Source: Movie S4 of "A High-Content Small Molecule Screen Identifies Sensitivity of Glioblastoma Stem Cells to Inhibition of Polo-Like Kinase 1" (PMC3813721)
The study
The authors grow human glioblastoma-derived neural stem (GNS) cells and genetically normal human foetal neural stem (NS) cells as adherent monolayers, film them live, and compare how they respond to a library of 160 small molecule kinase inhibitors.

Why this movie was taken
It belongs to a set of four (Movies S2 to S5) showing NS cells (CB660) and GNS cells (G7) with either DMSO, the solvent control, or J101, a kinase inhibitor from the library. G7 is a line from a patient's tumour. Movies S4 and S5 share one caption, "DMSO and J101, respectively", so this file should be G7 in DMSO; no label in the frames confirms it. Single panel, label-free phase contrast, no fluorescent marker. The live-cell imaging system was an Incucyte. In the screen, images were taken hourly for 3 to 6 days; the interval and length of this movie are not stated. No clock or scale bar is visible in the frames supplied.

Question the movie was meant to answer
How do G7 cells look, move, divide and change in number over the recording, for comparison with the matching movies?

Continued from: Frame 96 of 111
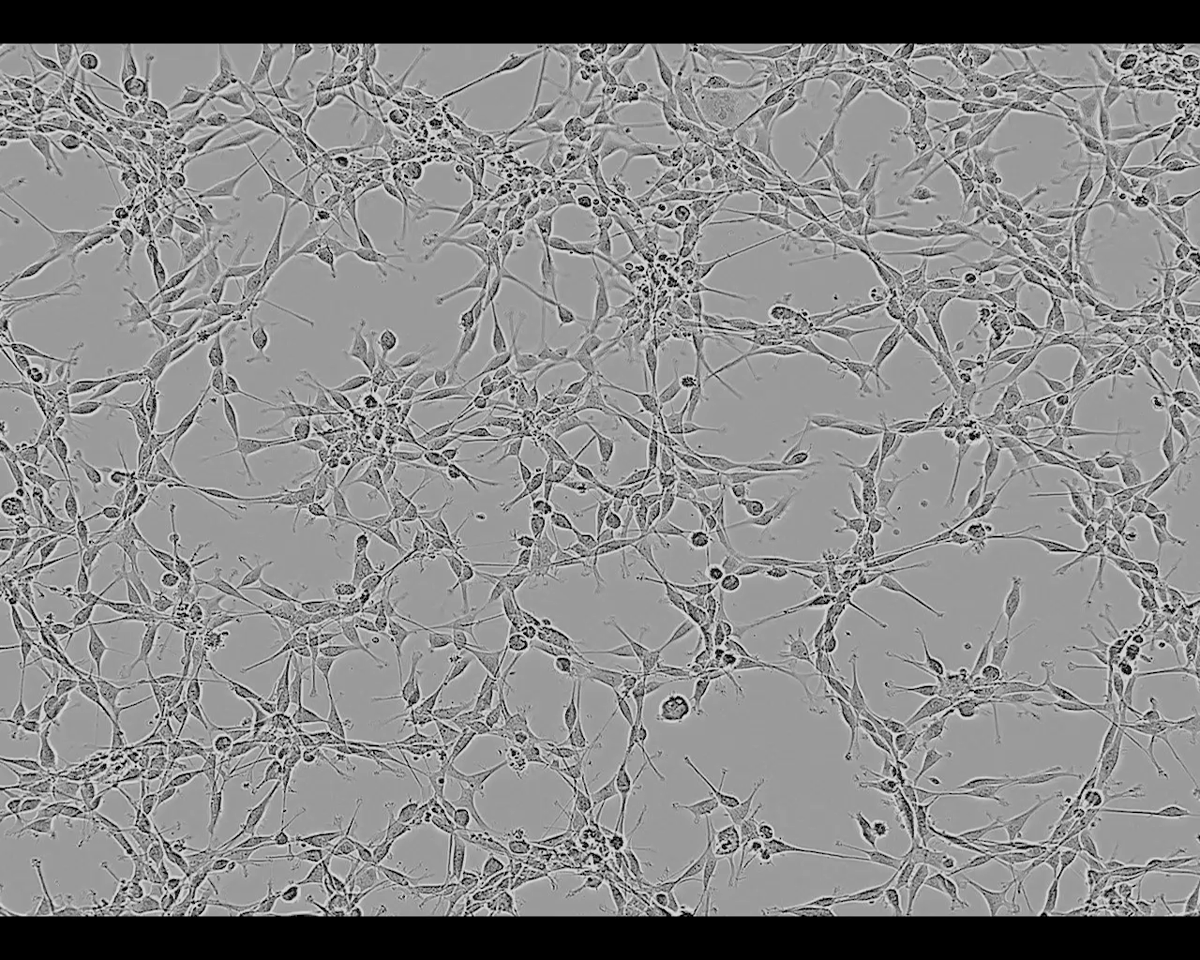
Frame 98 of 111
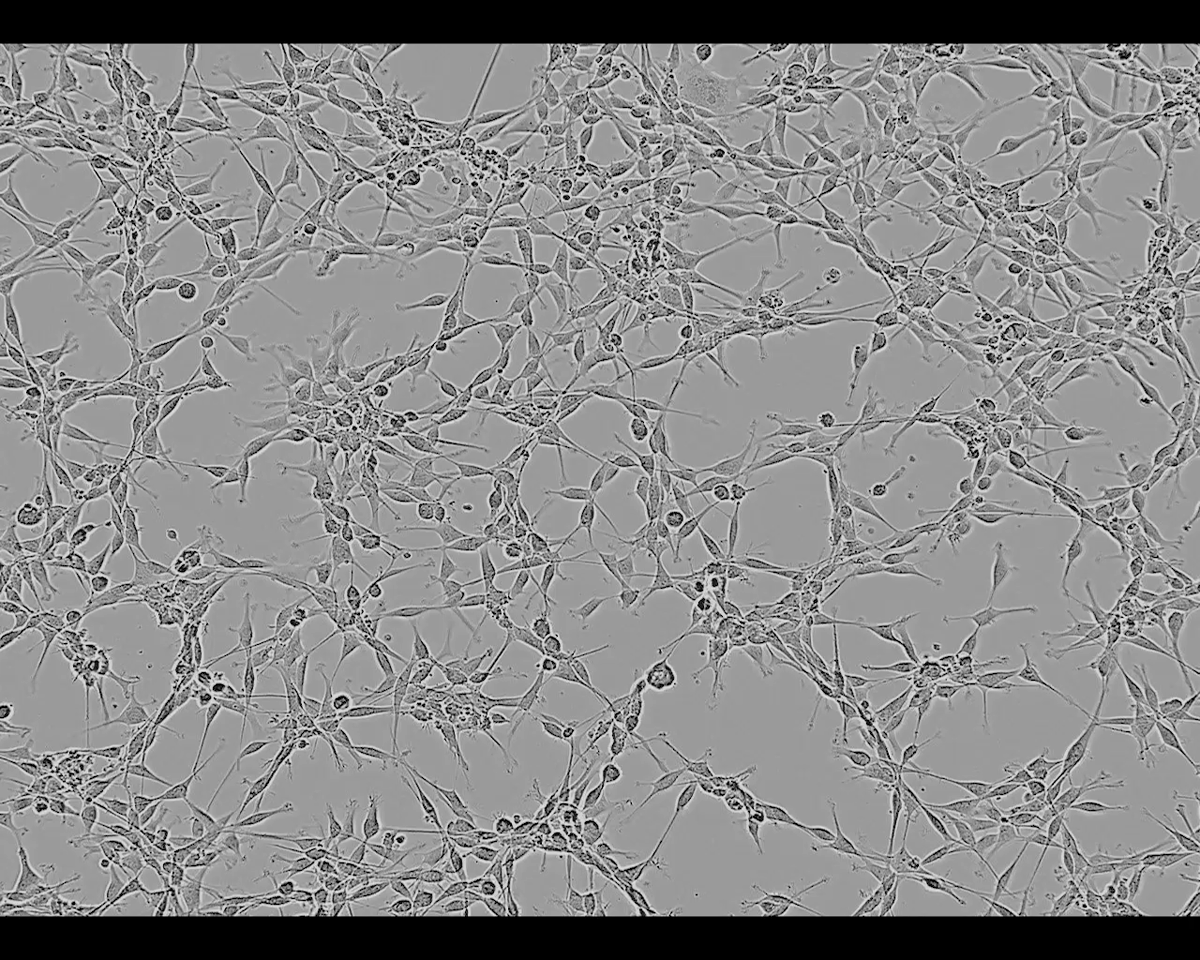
The cells break the cable beneath the central clearing and its two halves separate. Its left cells fall back into the mesh while its right cells crowd into a cluster that continues into the strand descending to the right, so that clearing now opens into the gap below. The multipolar group at the bottom of this gap meanwhile lines up into an oblique chain. Probably weaker cell-cell links fail under actomyosin pull while better-anchored neighbours align along the remaining tension.

What is probably the large round cell now sits at the tip of a strand rising from the bottom node, still knobbly and undivided; the strand has reached it more than it has moved. At the crowded cluster are three dark, bright-rimmed bodies. Two are small, dense ovals lying side by side, which could be separating daughters or condensed dying cells; the third is a larger round cell. A close round pair above them could be new daughters, but its origin is untraceable. The star-shaped node and the large, thin cell persist, and cell density does not visibly change.

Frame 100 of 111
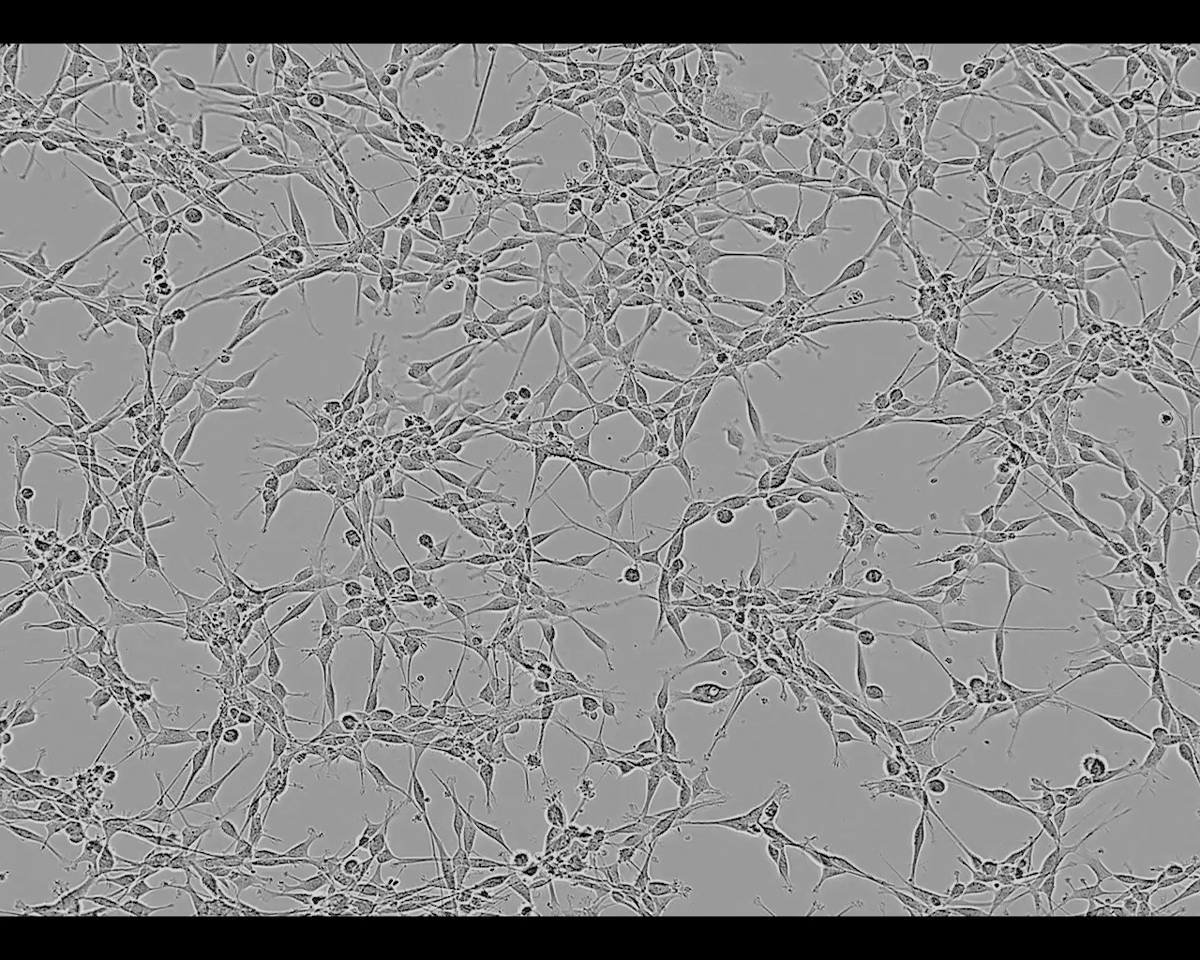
The cells form a new cable below the star-shaped node. There, a granular, multipolar patch and its neighbours line up into a long sideways strand, while cells stretch down from the node toward it. On the other side of the widened gap, spindle cells join into a curved chain that partly re-forms the lost arch. Actomyosin pull probably aligns cells wherever fresh contacts hold.

What is probably the large round cell has left the tip of the bottom strand. A large, tapered cell with a clear, ring-like inclusion now lies nearby, joined to the crowded cluster on the right. If it is the same cell, it has reattached and elongated without visible daughters, and the inclusion could be a vacuole or engulfed remains. That favours a stressed but living cell over one that is dying.

The three dark bodies are no longer distinct, so their fate is unknown. A small granular body above the bottom node looks fragmented, consistent with scattered death. The large, thin cell stays put, and cell density does not visibly change.

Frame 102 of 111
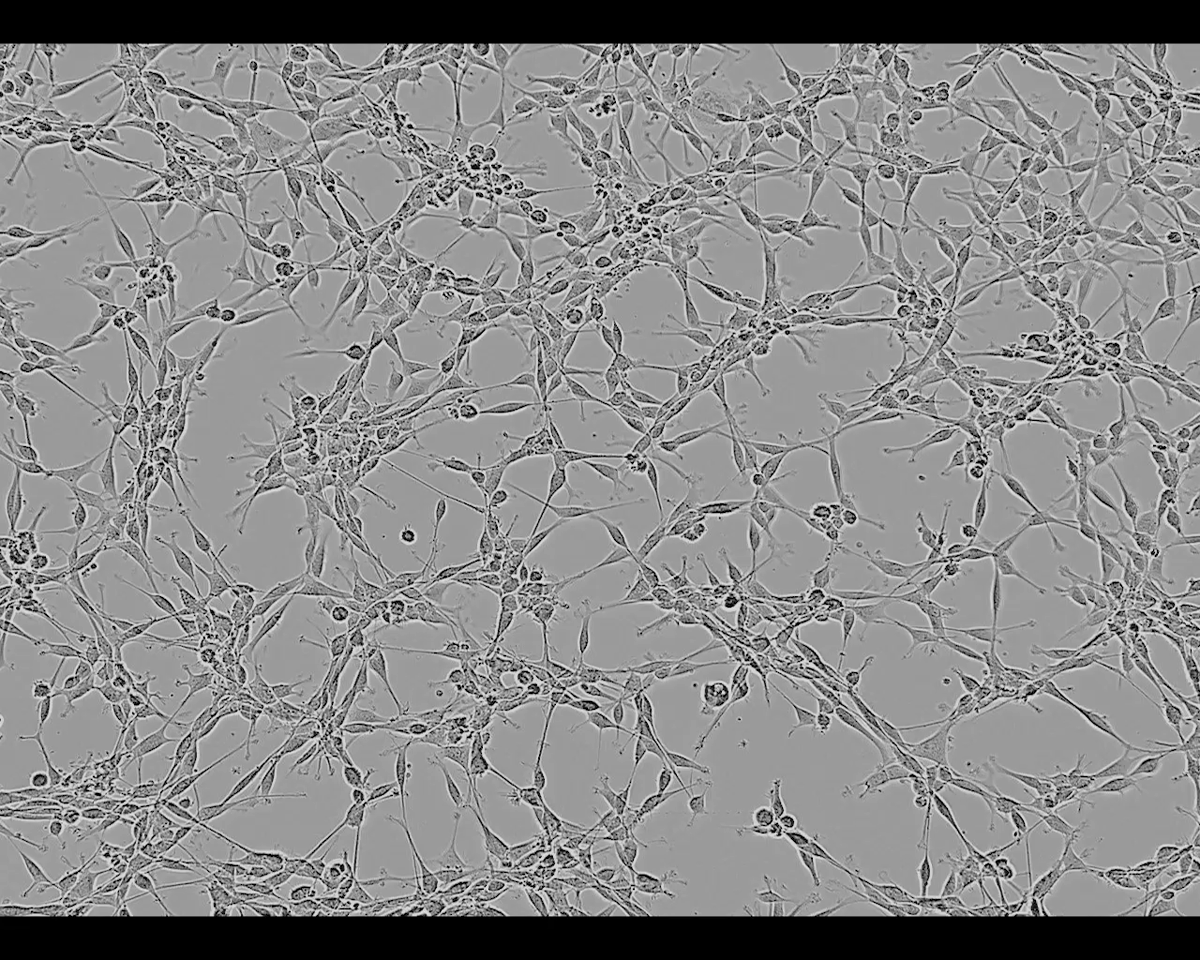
The cells give up the sideways cable below the star-shaped node and regroup as oblique strands. Its left part gathers into a small hub, with spindle cells running up toward the mesh and down to the lower left. Cells between this region and the star-shaped node draw aside, leaving a clearing with one small, round, spiky-edged cell alone in it; those spikes could be retraction fibres of a rounded mitotic cell or the blebs of a dying one. At the bottom, the link to the strand on the right also fails, leaving a few rounded cells at its free tip. Probably actomyosin pull again outlasts the weaker adhesions.

The tapered cell with the ring-like inclusion is probably now the large, bright-rimmed round cell at the same spot, with several vacuole-like compartments and no clear daughters. This strengthens its identity with the cell I have followed, and favours a stressed, vacuolated cell. A tight group of round cells right of centre may include recent divisions, but net growth over this interval is not evident.

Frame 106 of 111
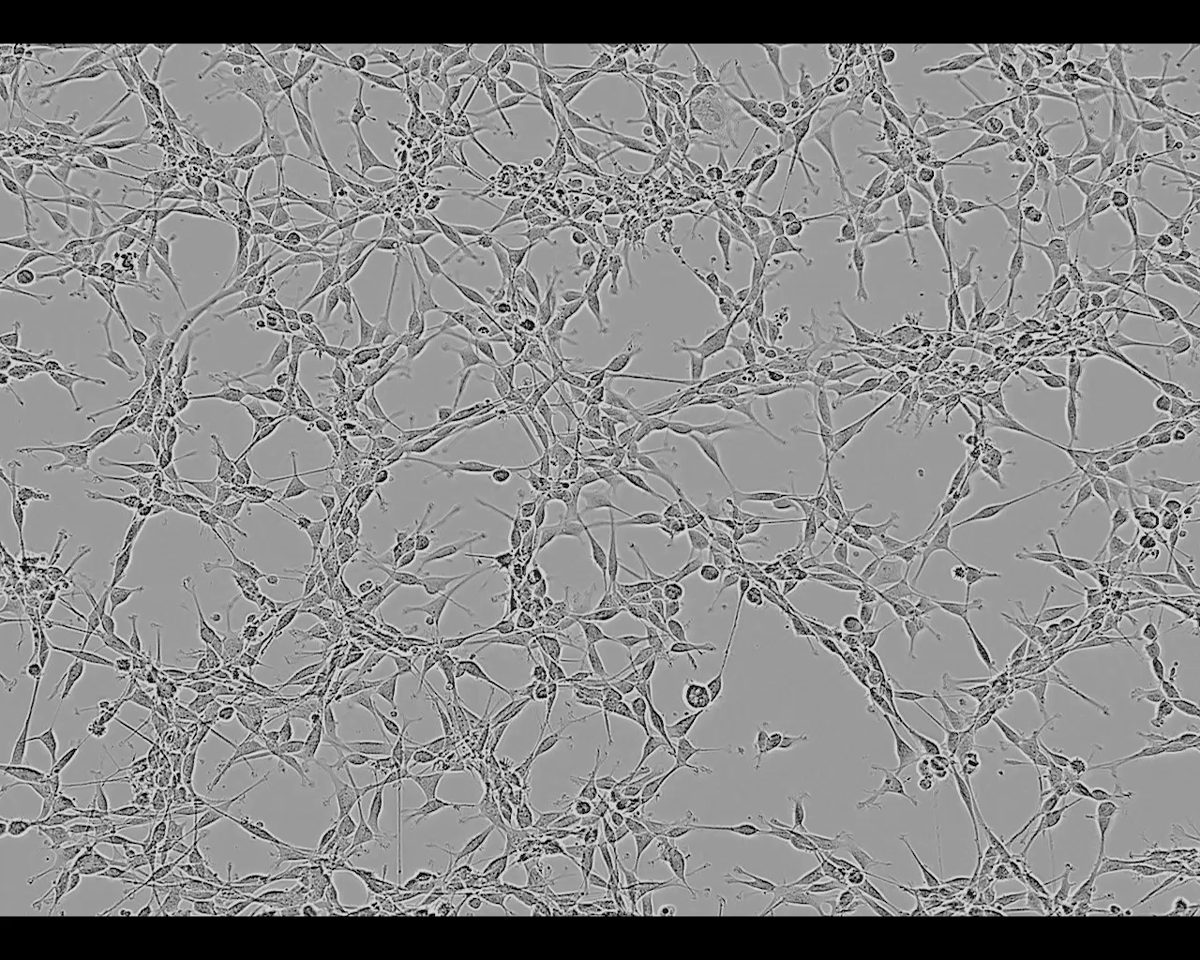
The small, round, spiky-edged cell in the clearing left of centre gives another sign of probable division. A dark round cell was already near that spot at frame 100. By frame 104 a tight group of about three short-process cells occupies almost the same place, and by 106 its members have extended longer processes. This favours a mitotic cell whose spikes were retraction fibres, with daughters re-spreading, over the blebbing death I had left open; in other cells, mitotic rounding comes with reduced adhesion to the matrix (PMC10104879). The split itself is not seen, and a third member implies that at least one neighbour moved in or that the division was abnormal.

The mesh keeps reconnecting. The star-shaped node disperses into a vertical strand and finer branches, while on the right crowded cells align into a broad sideways cable. Near the top centre, two granular patches become one elongated band, probably as moving cells drag remains along.

What is probably the large vacuolated cell stays round and undivided, ending against a small cell tethered to the strand above by a long, thin process. The large, thin cell remains in place. Cell density does not visibly change.

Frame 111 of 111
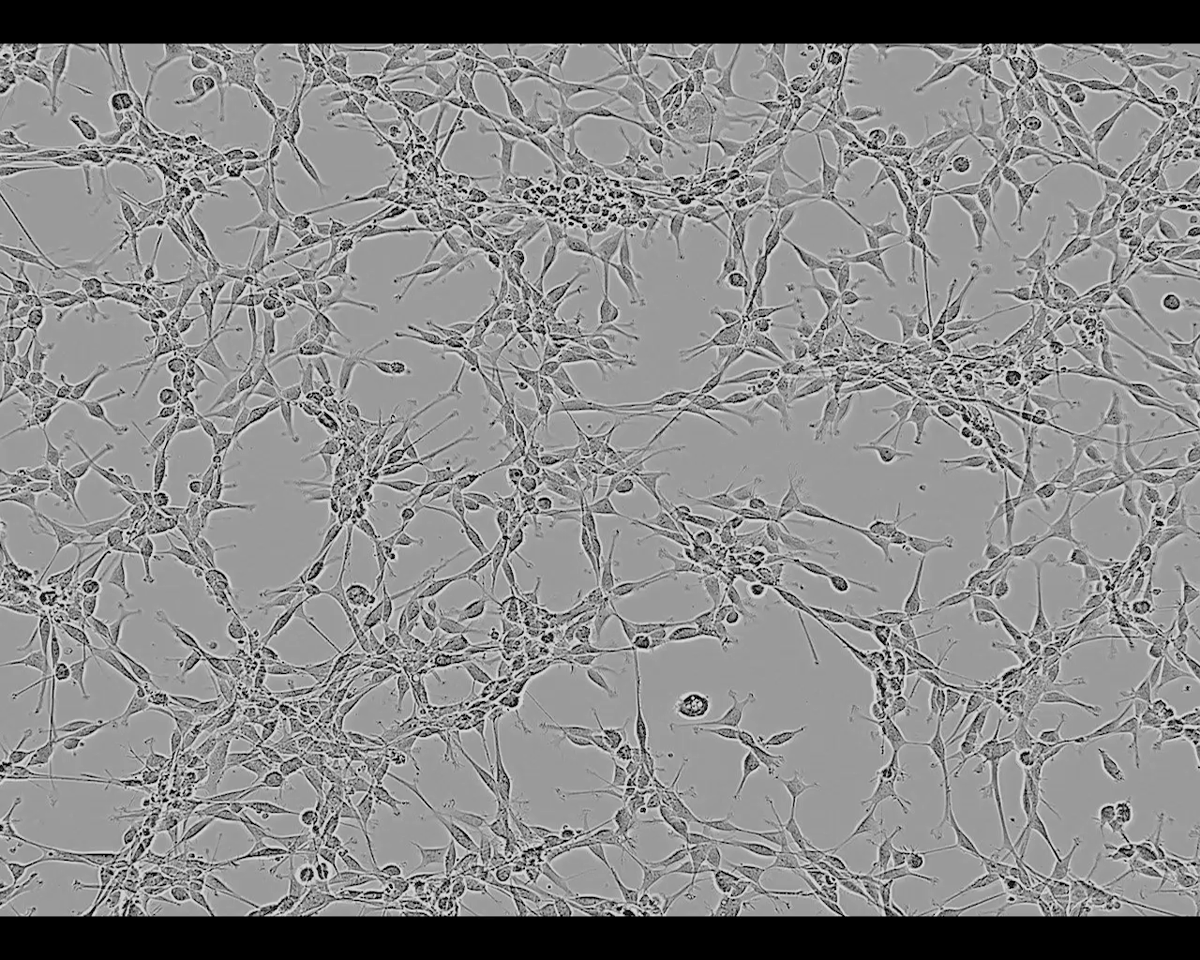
The cells end the movie as they have behaved throughout: attached, motile and re-forming their strands. Left of centre, a strand draws up into a dense tuft with parallel processes fanning out, while the cable descending on the right sags and breaks into clusters, leaving wider clearings. The granular band near the top centre contracts into a compact oval node, so aligned neighbours probably keep packing remains together.

Near the bottom, left of centre, a single dark round cell at frame 109 is replaced at the same place by two dark, parallel, bright-rimmed bodies. That is my best view of a division, probably late anaphase or just after the daughters part. The suspected daughters from frame 106 appear separated at 109, then merge untraceably into the mesh.

The large vacuolated cell loses its tethered neighbour and remains round and undivided; its fate is unresolved. The large, thin cell also persists. Overall, division, scattered death and vigorous migration coexist, without collapse. More cells are visible than at frame 1 and less substrate lies open, so growth probably outpaced death early on; crowding hides how much followed later.

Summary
The cells, probably G7 glioblastoma stem cells in DMSO, behave as a motile, dividing population that grips both substrate and neighbours. Times are frame numbers because the interval is not stated; the file holds 52 recorded images, each shown for two or three frames, so changes over two frames, as at 94 to 96, happen between consecutive images.

At frame 1 they are subconfluent spindles in loose strands. By frame 16 they have crossed old gaps and opened new ones, and by frames 31 to 46 they form a mesh with crowded nodes. From frame 53 to the end, cables straighten, break and re-form along new axes. Probably actomyosin pull aligns connected cells while weaker adhesions fail, freeing protrusions to explore open substrate; no frame measures force.

Rounded cells and pairs recur, consistent with division. Granular remains accumulate, especially near the top centre, where they form a compact node by frame 111. Visible cell bodies rise by about a quarter to a half by frame 31 and stand higher still at frame 57; covered area grows from about 64 to 75 per cent. Later growth is masked by clumping.

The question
Largely answered. Cells stay attached, mostly bipolar or with several short processes, and become more clustered (frames 1, 57, 111). They move vigorously without a shared direction, but too far between images to track or time. Division is supported by the plate-like cell at frame 64, the possible daughters at 102 to 106, and paired bodies replacing one round cell at 109 to 111; no complete division was followed. Scattered death coexists with early net growth, although cells cross the field edges. The comparison supports the file's identity: in Movie S5 similar spindles round up in large numbers, clump and lose about half their covered area, whereas here rounded cells stay few. That fits J101 blocking or prolonging mitosis, with loss of adhesion as an alternative. NS cells in Movie S2 are flatter but also gather into strands around clearings, so the mesh is not specific to tumour cells.

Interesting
1. A large, thin, granular cell near the top centre is present from frame 1 to frame 111, almost in place. It could be senescent, polyploid or differentiated. Its persistence is fairly sure, its identity unknown. Test: stain afterwards for senescence-associated β-galactosidase, GFAP and nestin, and measure DNA content.

2. A large, vacuolated cell repeatedly rounds and partly reattaches from about frame 53, without visible daughters; it may have been confused with a smaller neighbour at 85 to 87. A second large cell, near the left edge, is broad and spiky at 19 to 29 and rounded with clear compartments by 68 to 76. Both could be polyploid after failed mitosis, or stressed; glioma stem cells are reported to be prone to aberrant division and polyploidy (PMC4085484). Test: image H2B-GFP with a membrane marker at short intervals.

3. Granular remains collect where cables converge, ending as the oval node at frame 111. Live cells may drag debris, or crowding may promote local death. Accumulation is clear, the cause is not. Test: add a caspase-3/7 reporter and inert beads, then inhibit myosin II; beads collecting without local caspase signal would favour transport.

